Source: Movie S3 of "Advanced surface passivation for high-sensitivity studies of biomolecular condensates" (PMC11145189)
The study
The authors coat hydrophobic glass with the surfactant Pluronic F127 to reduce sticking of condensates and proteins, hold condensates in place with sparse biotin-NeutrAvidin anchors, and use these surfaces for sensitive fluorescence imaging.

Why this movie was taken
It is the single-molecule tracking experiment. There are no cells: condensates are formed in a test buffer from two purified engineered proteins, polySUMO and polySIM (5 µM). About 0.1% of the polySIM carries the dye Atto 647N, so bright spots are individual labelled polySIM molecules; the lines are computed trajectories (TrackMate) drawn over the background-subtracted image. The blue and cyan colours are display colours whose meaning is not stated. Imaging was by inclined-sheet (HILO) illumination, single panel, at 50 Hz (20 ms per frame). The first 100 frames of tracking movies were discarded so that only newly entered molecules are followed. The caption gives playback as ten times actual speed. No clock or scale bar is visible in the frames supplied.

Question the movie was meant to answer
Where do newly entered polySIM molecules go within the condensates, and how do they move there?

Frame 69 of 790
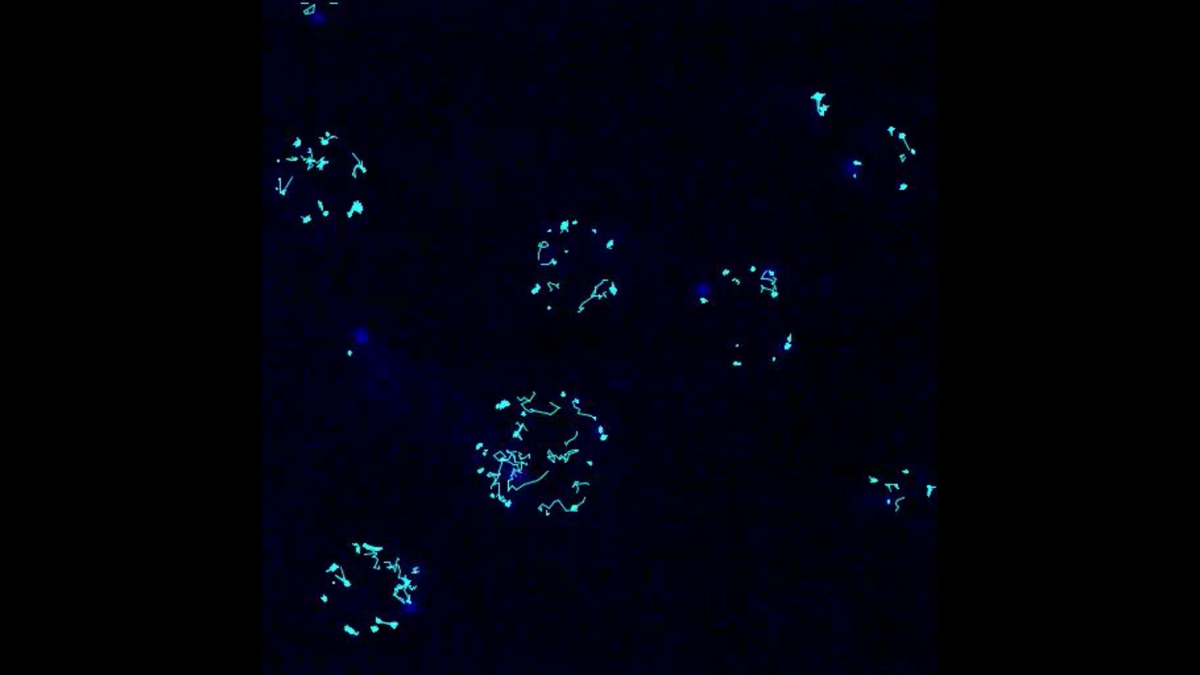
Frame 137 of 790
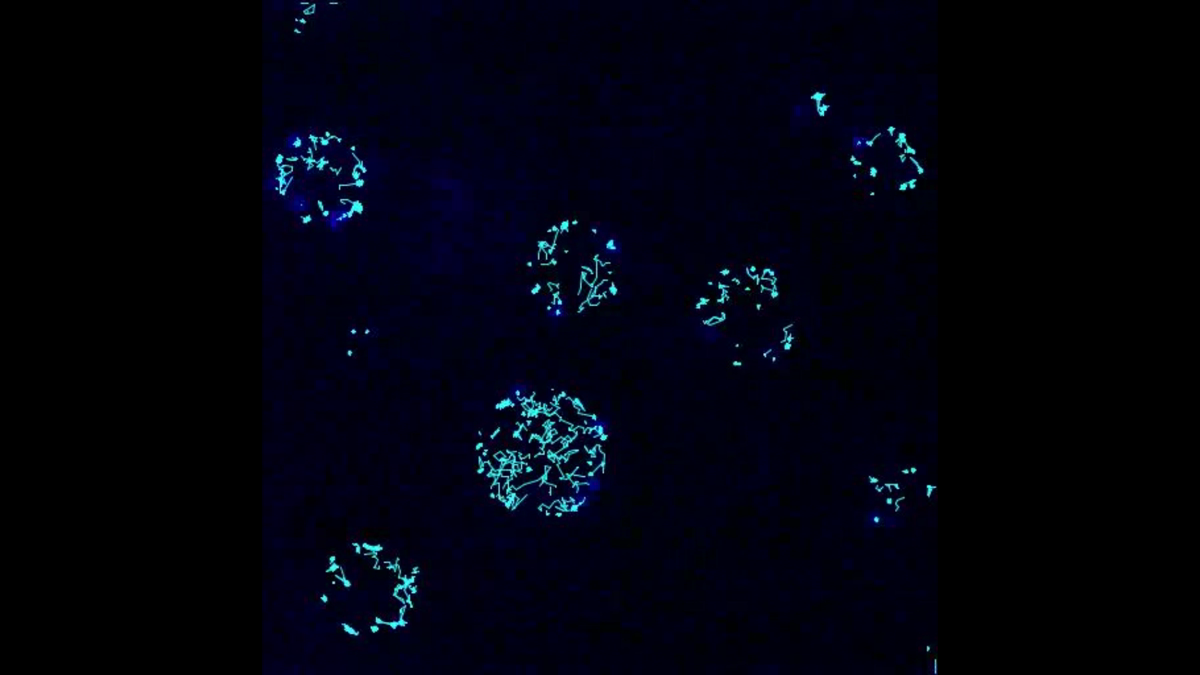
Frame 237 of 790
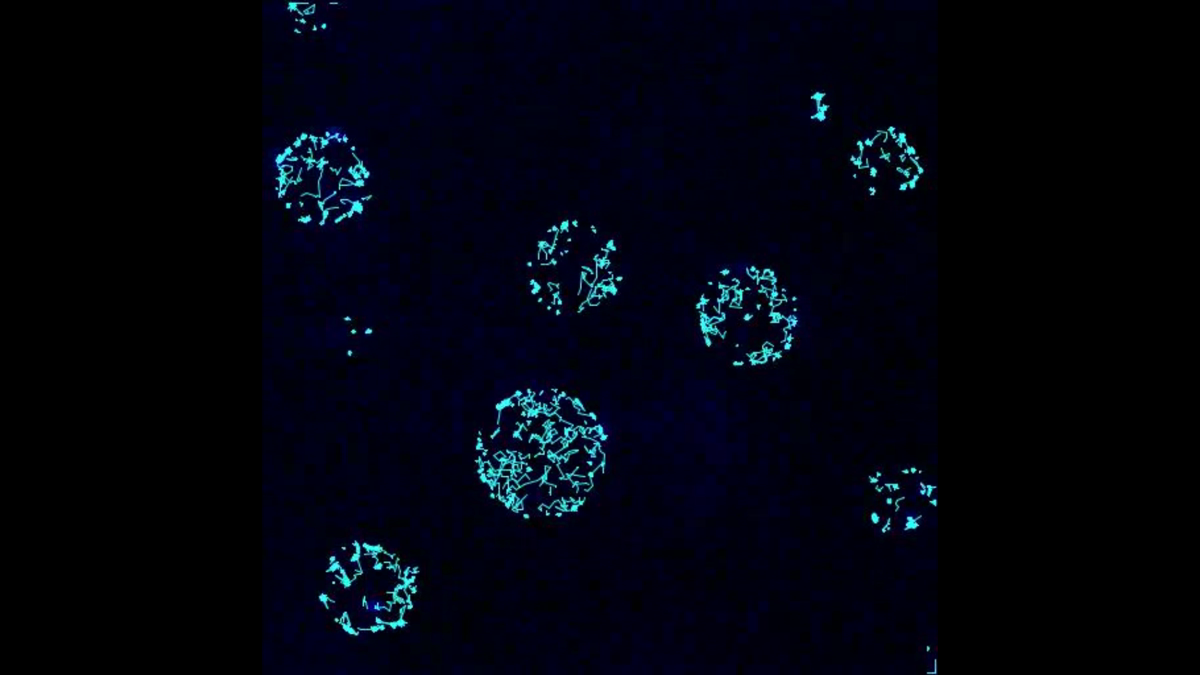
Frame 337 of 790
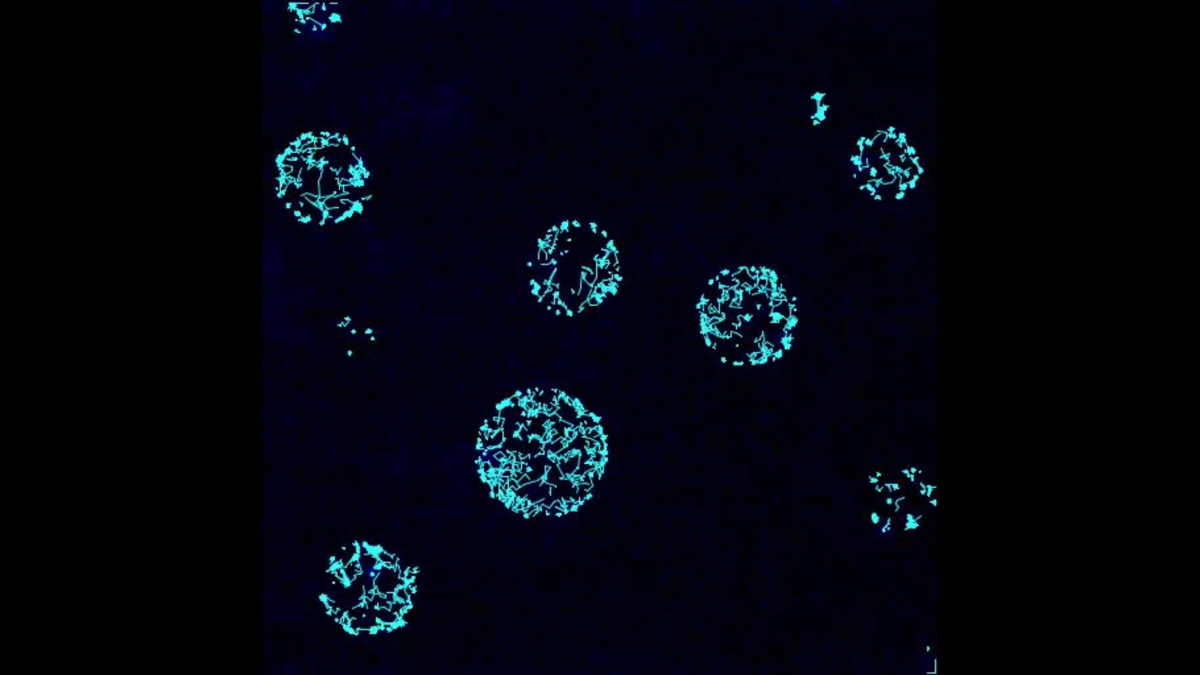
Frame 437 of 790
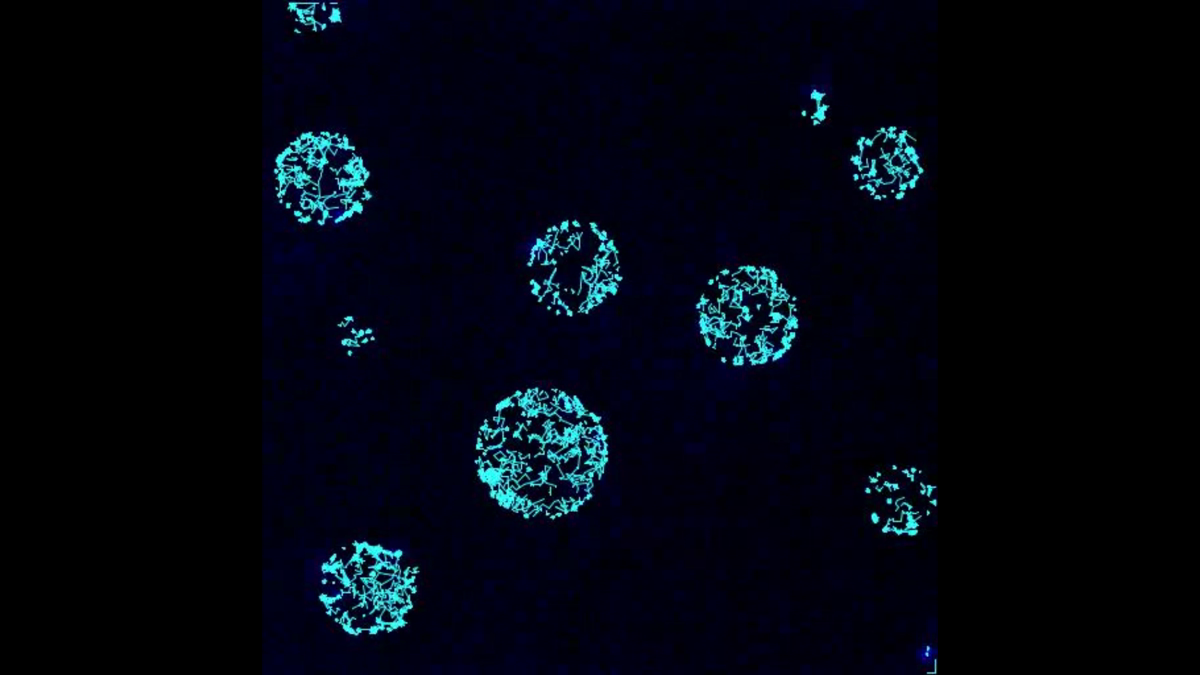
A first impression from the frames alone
Held polySIM gathers at the condensate surface before the interiors fill. Seen: by frames 25-69 discrete compact knots outline several condensates with nearly empty centres, and interior paths mostly come later. The notes report that companion movies place immobile tracks on the rims and mobile tracks inside without a comparable ring. Established: projecting a curved surface crowds points at its edge, but this should affect any molecules on that surface. Inference: the interface may offer longer-lived multivalent binding than the interior, for example through unsatisfied SUMO sites, altered chain conformation, or adsorbed surfactant stiffening the surface. In the last case the coating itself would contribute.

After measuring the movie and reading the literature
Slow protein molecules cluster at droplet edges
In these protein droplets, newly arrived molecules that stay put are found mostly near the droplet's edge while moving ones are spread more evenly, which the source paper already plots and discusses; whether the edge fills first or holds molecules longer is not established.

Newly arrived polySIM molecules that hardly move do mark droplet rims. What the movies do not show is why, whether the rim comes first, or whether molecules stay there longer.

S3 mixes all tracks; S5 and S6 divide the same field into immobile and mobile classes. Within 250 nm of the edge lie 65-81% of immobile tracks but 29-39% of mobile tracks in the five complete condensates, where that band covers 25-34% of the disc. Immobile tracks favour the rim more than mobile ones in 7 of 7 condensates measured. These come from one field; S4-S6 are no independent repeats.

Projection matters. Molecules on a sphere's surface, seen through its full depth, would put 50-58% in the band. The fitted outlines give more in 5 of 5 condensates, but a radius 56 nm larger leaves 3 of 5 significant and 111 nm larger leaves none. So a projected surface shell remains possible. Even filling of the volume predicts too few at the rim at each radius tried.

Timing is mixed. Before about frame 67 the rim share is higher in 5 of 5 condensates (70/106 versus 349/721), driven by mobile tracks; moving the cut to 136 leaves 3 of 5 and no significance. Immobile tracks alone show no trend. The largest droplet has interior paths by frame 69. Because paths stay drawn, interiors must appear to fill.

Dwell gives no support for longer holding: 0.134 s at rim, 0.146 s inside (p = 0.22). But the video is compressed and thinned, and simulated power is only 36% for a 1.5-fold and 78% for a 2-fold difference. More frequent capture near the surface is my preferred inference, not a demonstration. Classification is a serious rival: the 3 um/s boundary is close to what localisation error could produce, and gliding along the limb looks slower than it is (simulation). My drawn-pixel tracks also give higher mobile shares than the paper's plots, so only the direction is reliable.

The main finding is the paper's own: 5C shows faster edge recovery, 5E and 5F the immobile ring and lower peripheral mobile share (n = 7), and 5G more available sites. Its Discussion names viscoelasticity, conformation and surface tension too. Supplementary figures concern other experiments. Boundary localisation is also known for mRNA (PMC10526803) and FUS condensates (PMC12047979).

Verdict: ring confirmed and already published; order, dwell and cause open.

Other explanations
1. Full-depth projection of immobile molecules lying on the sphere's surface (compatible): predicts rim fraction 0.50-0.58. At the fitted radius the data exceed it in 5 of 5, but a radius 56-111 nm larger removes most or all of the excess. It shapes the ring and still places immobile molecules at the surface. Even filling of a ball (0.13-0.20 at full depth, at most 0.32 in a thin slice) is disfavoured at every radius tried.
2. Detection or classification bias (about 25%): the 3 um/s cut is 60 nm per frame, near what a stationary spot gives with 30 nm localisation error (2.66 um/s, simulated); at D = 0.05 um2/s gliding at the limb reads 3.29 rather than 3.87 um/s. Localisation error itself was not measured. Rim knots show slight tangential elongation (0.042-0.056, SEM 0.017; centre 0.009-0.013), but only 2 rim knots were isolated, so crowding may cause it.
3. Surface entry plus bleaching (about 10% alone): early mobile tracks are rim-biased, which fits; but tracks start throughout and inward and outward moves are equal (50 versus 50).
4. Viscoelasticity, conformation, surface tension (about 10%): named by the authors, untested.
5. Pluronic on droplets: no tracking without it, untested. Ring is even in azimuth (resultants 0.05-0.16), which does not decide.

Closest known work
PMC11145189 (opened, checks, and Fig. 5): same data and same claim. PMC10888978, its preprint (opened passages): same claim. PMC12047979 (opened passages): tethered FUS condensates tracked by HILO; confined domains move to the periphery on ageing, free dye confined near the surface; other protein, ageing effect. PMC10526803 (opened passages): about 80% of colocalised mRNAs at granule boundaries, in cells; adsorption proposed. PMC11424094 (opened passages): theory of interface resistance naming SIM-SUMO as able to saturate bonds. PMC13645380 (opened passages): theory of attachment at interface and in bulk. PMC12262706 (opened passages): tethering and measured diffusion. Left as new: only the low-power rim-centre dwell comparison and the projection check.

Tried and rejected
Not supported: a robust rim-then-interior sequence (cut-dependent); longer rim dwell (not detected, low power); net inward migration. Disfavoured: evenly filled ball. Withdrawn: my own claim that a full projected shell is exceeded, which depends on radius, and the first tangential elongation value (0.233), which fell to about 0.05 with knots separated in time. No repeated frames: all kept frames differ.

